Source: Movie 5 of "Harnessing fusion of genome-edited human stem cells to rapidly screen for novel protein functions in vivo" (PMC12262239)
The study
The authors use PEG to fuse human induced pluripotent stem cells (hiPSCs) carrying different fluorescent tags at endogenous genes, so that new tag combinations can be imaged without further editing. They use this to survey endocytic and actin proteins against organelle markers.

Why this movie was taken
It is the lysosome-marker part of the survey. An AP2-RFP; ArpC3-HaloTag line was fused with a Lamp1-GFP line. Lamp1 marks lysosomes; AP2 is a clathrin-mediated endocytosis adaptor; ArpC3 is a subunit of the Arp2/3 complex, which nucleates branched actin. Four panels, left to right: Lamp1-GFP, AP2-RFP, ArpC3-HaloTag (each in grey), and the merge (Lamp1 green, AP2 magenta, ArpC3 blue/cyan). Live imaging, apparently single-plane Hi-Lo TIRF (an angle that reaches intracellular signal) at about 1 frame per second; the matching figures state this, the caption does not. The printed clock runs from 00:00 to 02:00 (read as min:s). Playback 8 frames/s. Scale bar 1 µm.

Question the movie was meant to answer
Where are the AP2 and ArpC3 signals relative to Lamp1-marked structures, and how do the three signals behave over time?

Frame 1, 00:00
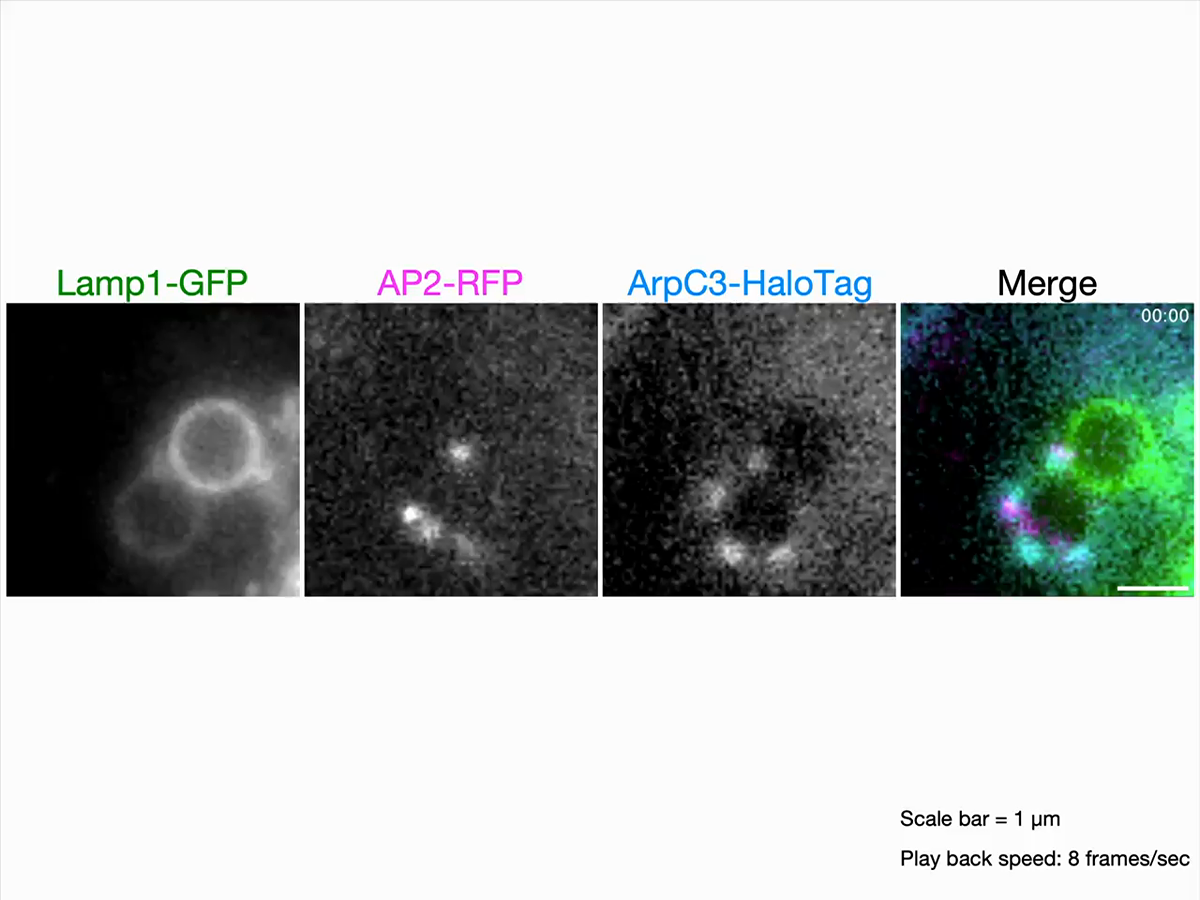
Lysosomes are acidic, degradative organelles whose limiting membrane is rich in Lamp1. AP2 normally binds PI(4,5)P2 and cargo at the plasma membrane and recruits clathrin to build coated pits; the Arp2/3 complex, reported by ArpC3, nucleates branched actin that helps bend and pull such membranes inward. Both have also been linked to endolysosomes in other work: WASH-driven Arp2/3 actin on endosomes and lysosomes, and AP2 with clathrin during lysosome reformation. Fusing the two hiPSC lines puts all three tags in one cytoplasm, so the movie can ask whether AP2 and ArpC3 assemble on Lamp1 membranes, and for how long.

At the start, two rounded Lamp1 compartments, each just over 1 µm across, lie against each other: one strongly labelled, one faint, perhaps with less Lamp1 or lying partly out of focus. Diffuse ArpC3 is depleted where they sit, as expected if their lumens exclude cytosol. AP2 and ArpC3 puncta cluster mainly around the fainter compartment. They nearly coincide near where the two compartments meet, while along the far side AP2 forms a short row with ArpC3 patches beside it, more offset than overlapping. Coats on the organelle itself are possible, but pits on nearby plasma membrane could look the same in one plane.

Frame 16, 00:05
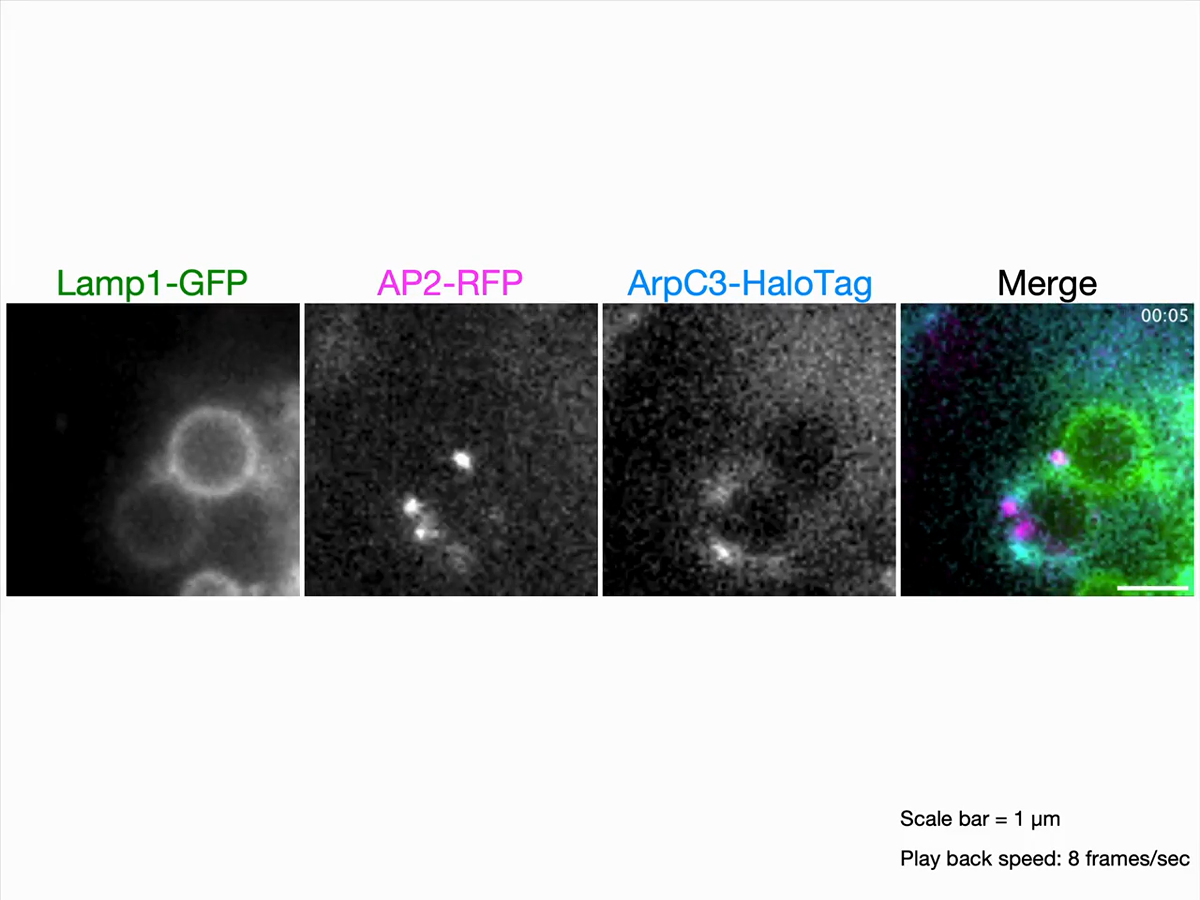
Arp2/3 turns over faster than AP2 here. Beside the junction of the two compartments, the ArpC3 patch is gone by about 00:03 while its AP2 punctum stays and becomes more compact. Along the far side of the faint compartment, one ArpC3 patch strengthens until about 00:04 and then weakens to a thin arc following the rim, another dims, and a third stays strong next to two persistent AP2 puncta. The AP2 row has resolved into those two spots plus a weak remnant. The separate AP2 panel runs about 2 s ahead of the clock and the merge, so AP2 times here follow the merge.

In typical clathrin-mediated endocytosis, a late Arp2/3 burst accompanies AP2 loss as the vesicle leaves. Losing ArpC3 while AP2 stays does not fit that ending, so this probably reflects branched-actin disassembly around a stable coat, perhaps an abortive pulse. A small focus shift could contribute, since AP2 sharpened early. The puncta still follow the rim, which favours an organelle association without proving it. Another Lamp1 ring has begun to move into view beside the pair.

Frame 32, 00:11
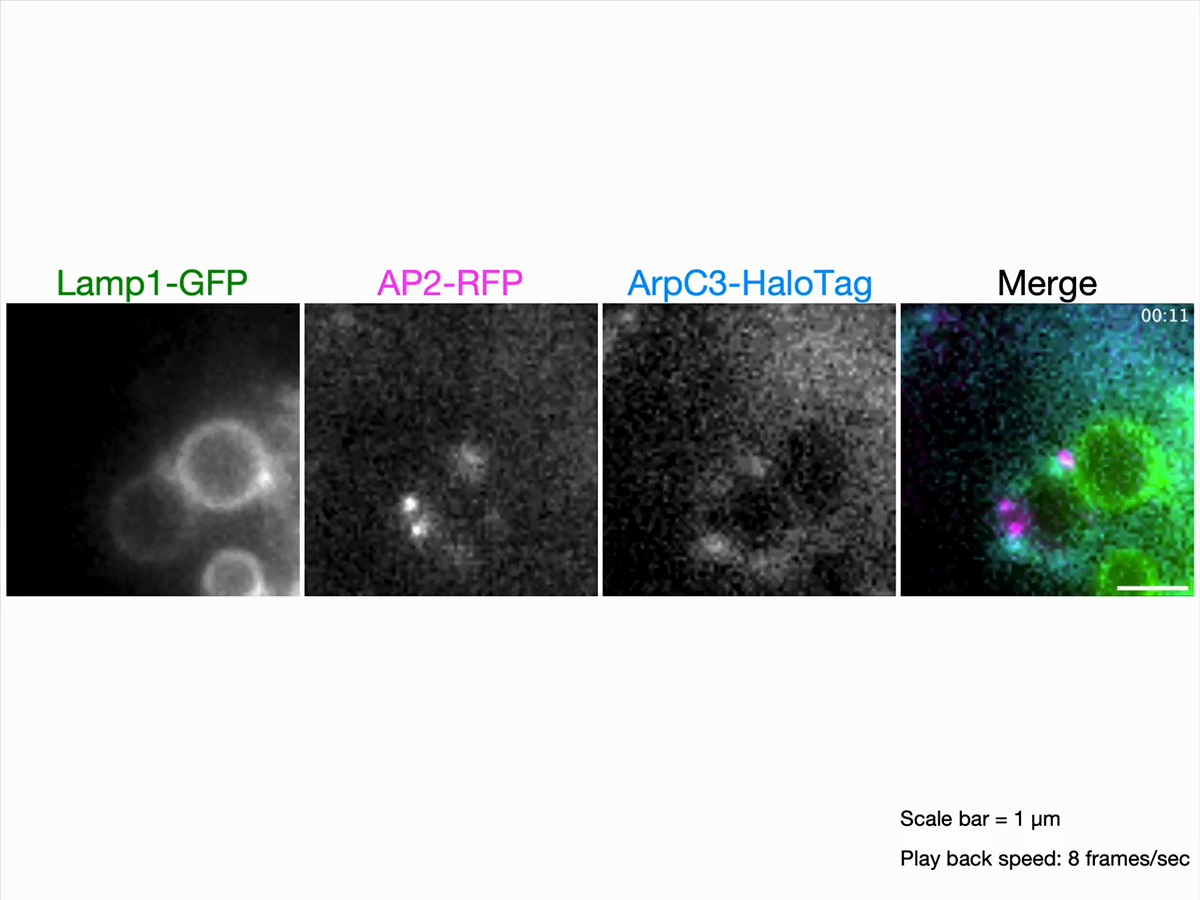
Branched actin reassembles beside the coat between the two lysosomes while that coat stays assembled. A small ArpC3 patch returns there by about 00:08, 0.2-0.3 µm from the AP2 punctum, which is still as compact at 00:11 as before. In similarly tagged hiPSCs, Arp2/3 actin sits about 0.15 µm to one side of a plasma-membrane coat at scission [PMC9217951], so this could be a late endocytic pulse on a stalled coat, and my earlier suggestion of an abortive pulse now looks less likely. The coat has not yet weakened, so nothing shows that the pulse is completing an event.

Along the faint compartment, the strongest ArpC3 patch dims and spreads from about 00:09, while its two AP2 neighbours persist. Actin there is again the less stable partner, with no sign that those coats are finishing.

The Lamp1 organelles keep shifting: the smaller ring moves further into view, and a Lamp1-rich spot stands out on the bright lysosome's outer edge, away from the AP2 puncta. It may be a small docked vesicle or locally concentrated membrane.

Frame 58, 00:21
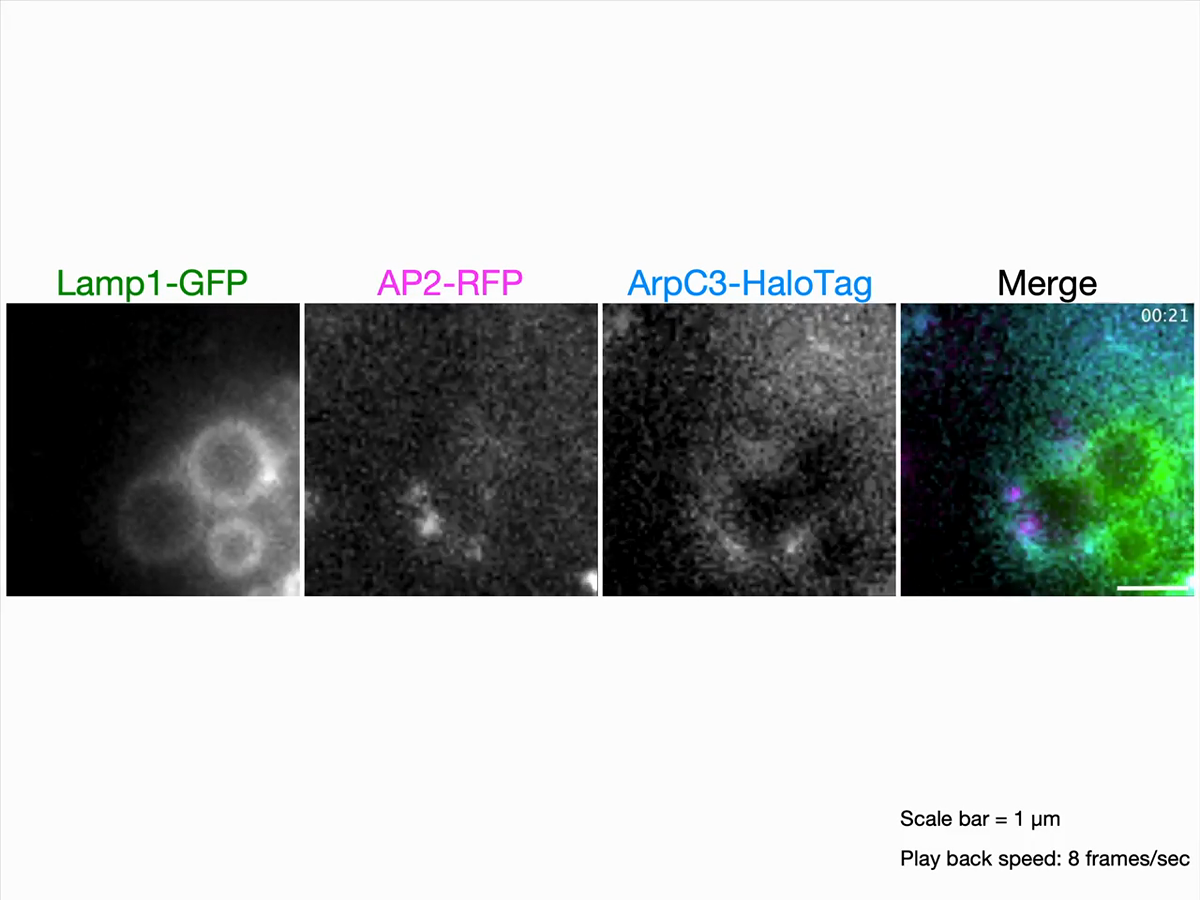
The junction coat blurs, sharpens and blurs again without clear loss of AP2. Its AP2 spreads into a haze at 00:12-00:14, is compact at 00:15-00:20 and is hazy again at 00:21, yet the total signal in the patch does not fall at either change. The bright lysosome's ring also blurs at 00:21, so a depth change explains this second haze better than coat disassembly. ArpC3 forms a sharp patch 0.2-0.3 µm to one side of the coat at 00:15-00:18 and has faded by 00:21. An Arp2/3 pulse therefore precedes the haze, but no departing vesicle is visible. The far-side coats are sharp at 00:12-00:13 and blur as this one sharpens at 00:15, so the sites probably lie at different depths.

Arp2/3 also assembles a new elongated patch on the faint compartment's rim, where it faces the smaller lysosome. It has formed by 00:14 and persists to 00:21, with weak AP2 about 0.2 µm away. Meanwhile the smaller lysosome moves about half a micrometre toward the pair. Actin could help tether or shape these membranes, but nothing here shows that it drives the movement.

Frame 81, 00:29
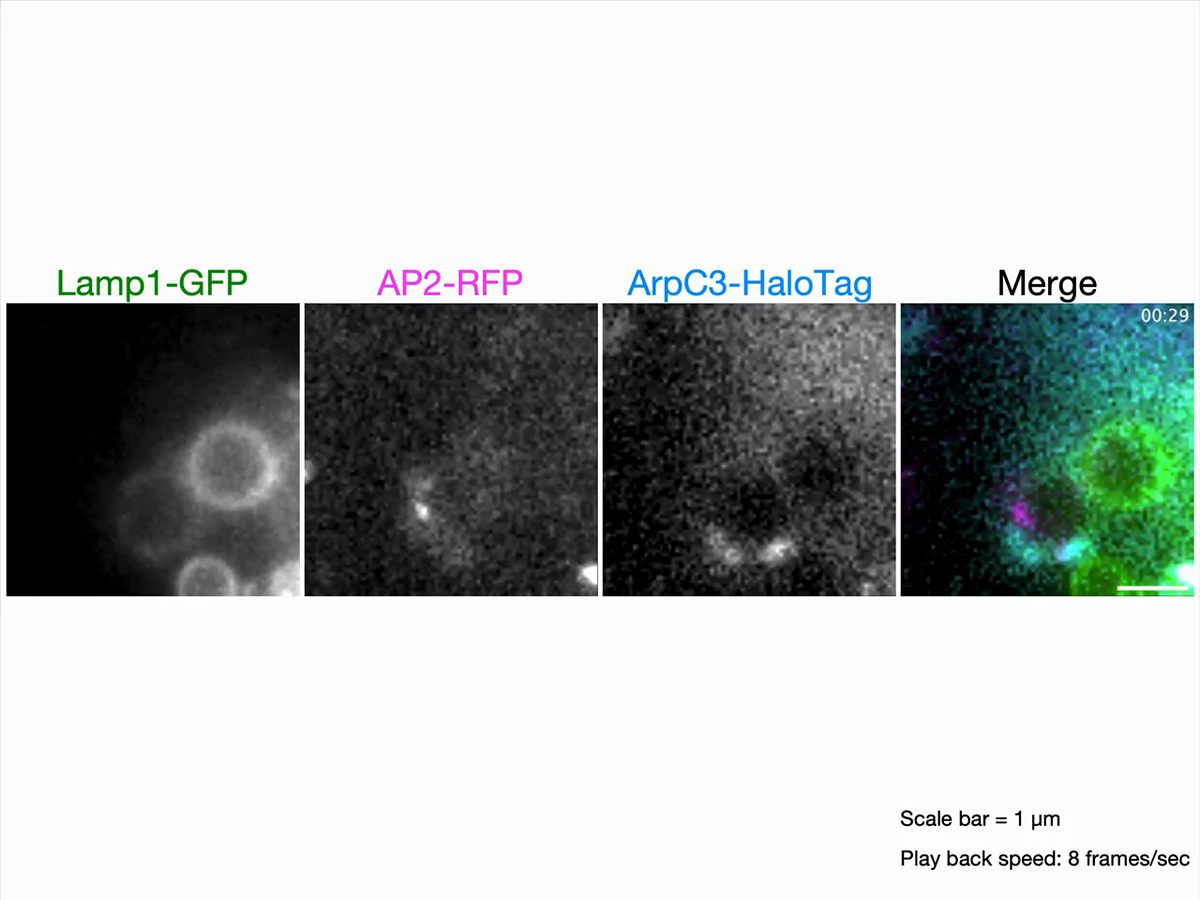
Arp2/3 actin on the faint compartment's rim persists after the neighbouring small lysosome moves away, so the patch probably belongs to that compartment or to nearby plasma membrane. The small lysosome stays close until about 00:25, then shifts roughly 0.5 µm by 00:27, a quick step compatible with motor transport, though neither motors nor tracks are labelled. The ArpC3 patch stays behind and is brighter at 00:28-00:29, which weakens the tethering idea I raised at 00:21.

A second ArpC3 patch sharpens farther along the same rim, while the weak AP2 there remains diffuse. The strongest AP2 punctum stays compact, 0.3 µm from a weak ArpC3 patch and about 0.6 µm from a brighter one, and its partner dims. Actin strengthening where AP2 is weak could reflect AP2-independent nucleation, such as by WASH, or late-stage pits.

At the junction, ArpC3 flickers around 00:23-00:26 while the AP2 haze sinks to background at 00:24-00:26 and returns, still diffuse, at 00:27-00:28. The bright lysosome's ring is least sharp in the same seconds, so this coat more likely passed out of focus than left.

A very bright object with both Lamp1 and AP2-channel signal also enters at the edge of the view at 00:21. It is too bright to read as a single coat.

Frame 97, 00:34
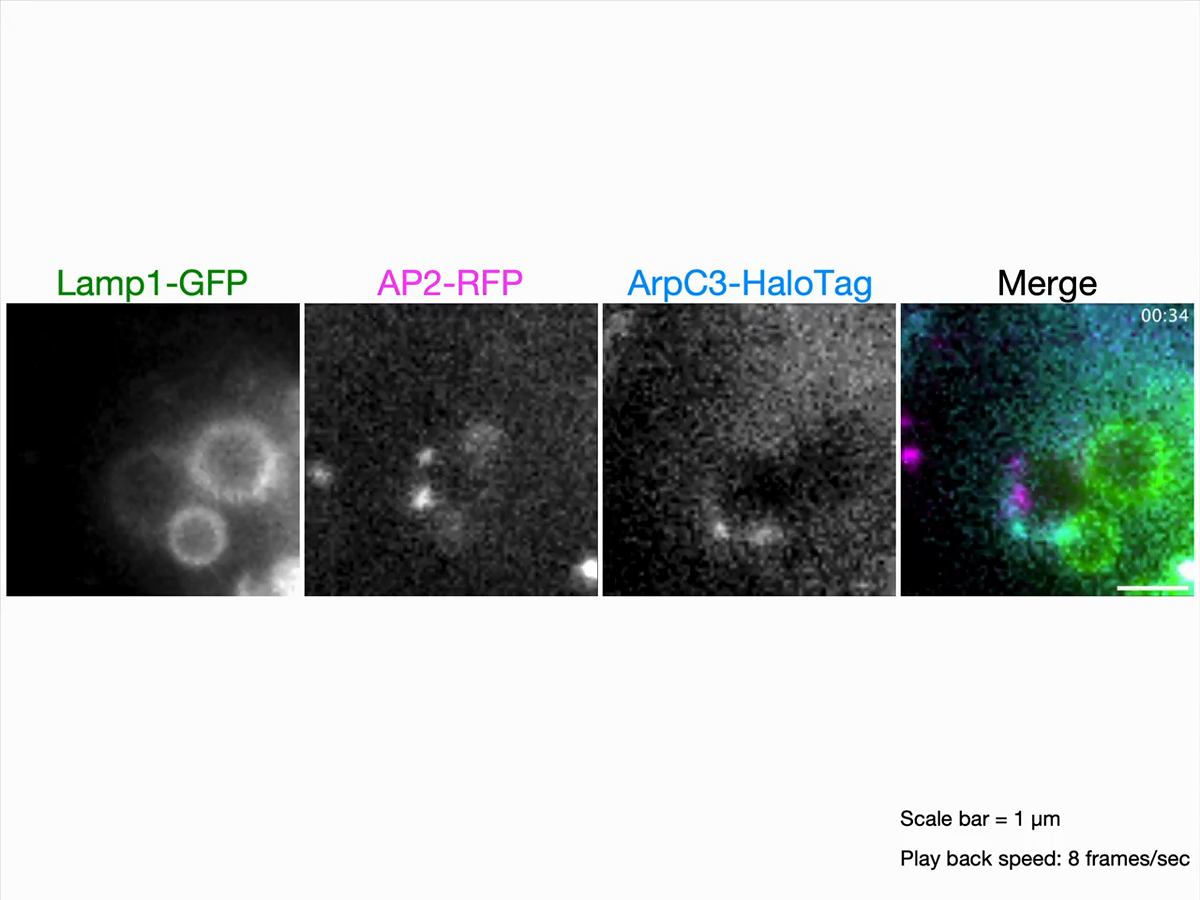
The small lysosome returns to the cluster: it moves about 0.2 µm in the first second, then drifts closer, ending roughly 0.5 µm from its 00:29 position by 00:34. Its back-and-forth course is typical of motor-driven organelles. The ArpC3 patch it approaches dims and broadens rather than intensifying, so again nothing suggests that Arp2/3 actin propels it, although the patch now borders the renewed contact and could still hold membranes together.

Along the faint compartment, a second AP2 punctum sharpens at about 00:31 and stays beside the persistent one. ArpC3 remains offset, concentrating by 00:34 into a compact spot about 0.5 µm beyond this pair. The persistent AP2 punctum shifts about 0.25 µm with the faint compartment, which moves about 0.3 µm, while the bright lysosome hardly moves; this supports physical association. An AP2 punctum also appears from 00:30 away from any visible Lamp1 organelle, without an obvious ArpC3 patch, so AP2 assemblies are not restricted to lysosomes.

At the old junction only a faint, fluctuating AP2 haze is visible, so that coat is either still out of focus or partly disassembled.

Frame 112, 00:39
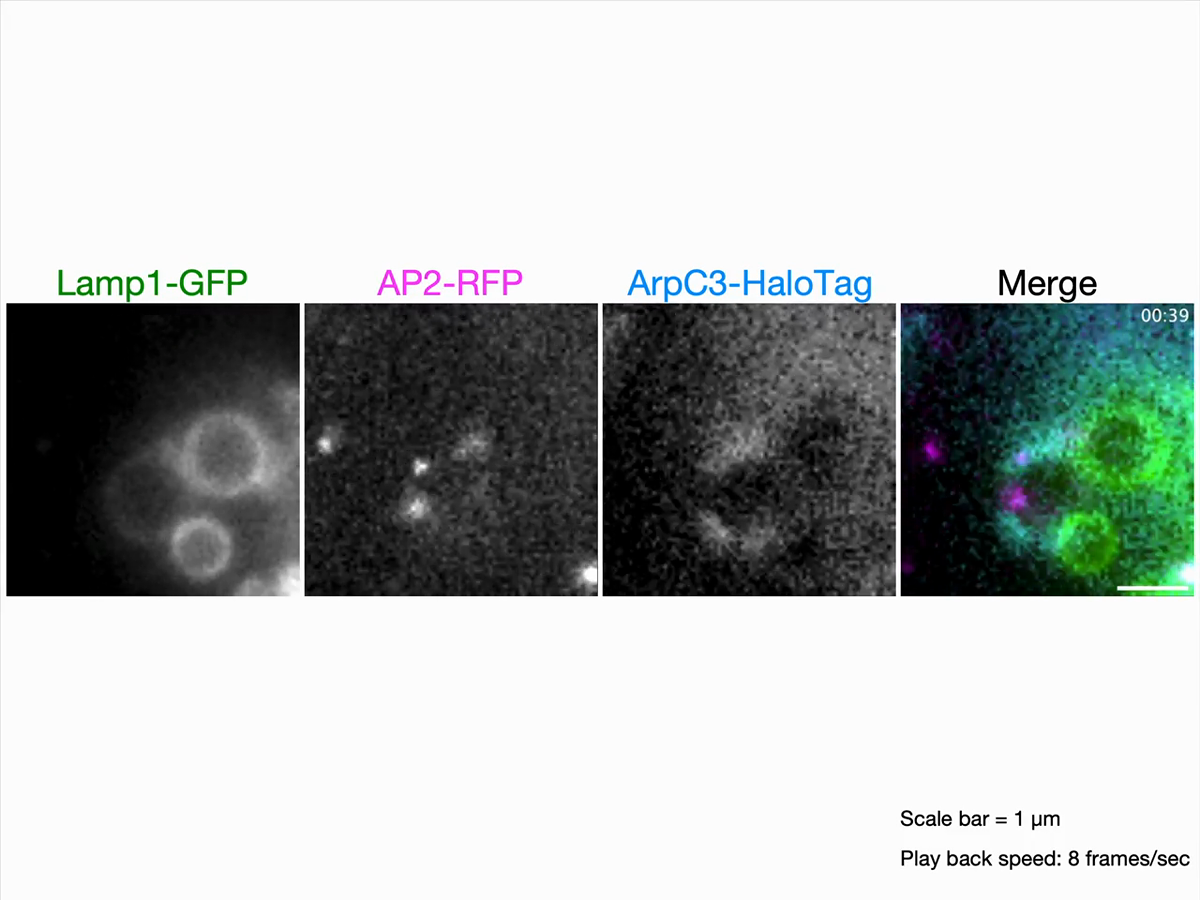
Branched actin is now building up on a new stretch of the faint compartment's rim while it weakens on the old one. From about 00:36, ArpC3 rises on the side facing the bright lysosome. By 00:39 it forms a broad band, with one end near the second AP2 punctum and the other at the old junction. The two compact patches near the small lysosome last until 00:38, then spread and dim. The second AP2 punctum stays compact throughout, so defocus alone is unlikely to explain the exchange. The band is wider than the coat, which fits Arp2/3 nucleation along a membrane, perhaps WASH-driven, better than a single endocytic burst.

At the junction, the AP2 haze recovers by 00:36 to about the strength the sharp coat had at 00:20, but it stays diffuse, so the material I saw fade was probably out of focus rather than lost.

The two rim AP2 puncta and the faint compartment all stay nearly still while the bright lysosome moves about 0.25 µm, so these coats do not follow the bright lysosome. The AP2 punctum away from the lysosomes moves about 0.3 µm on its own.

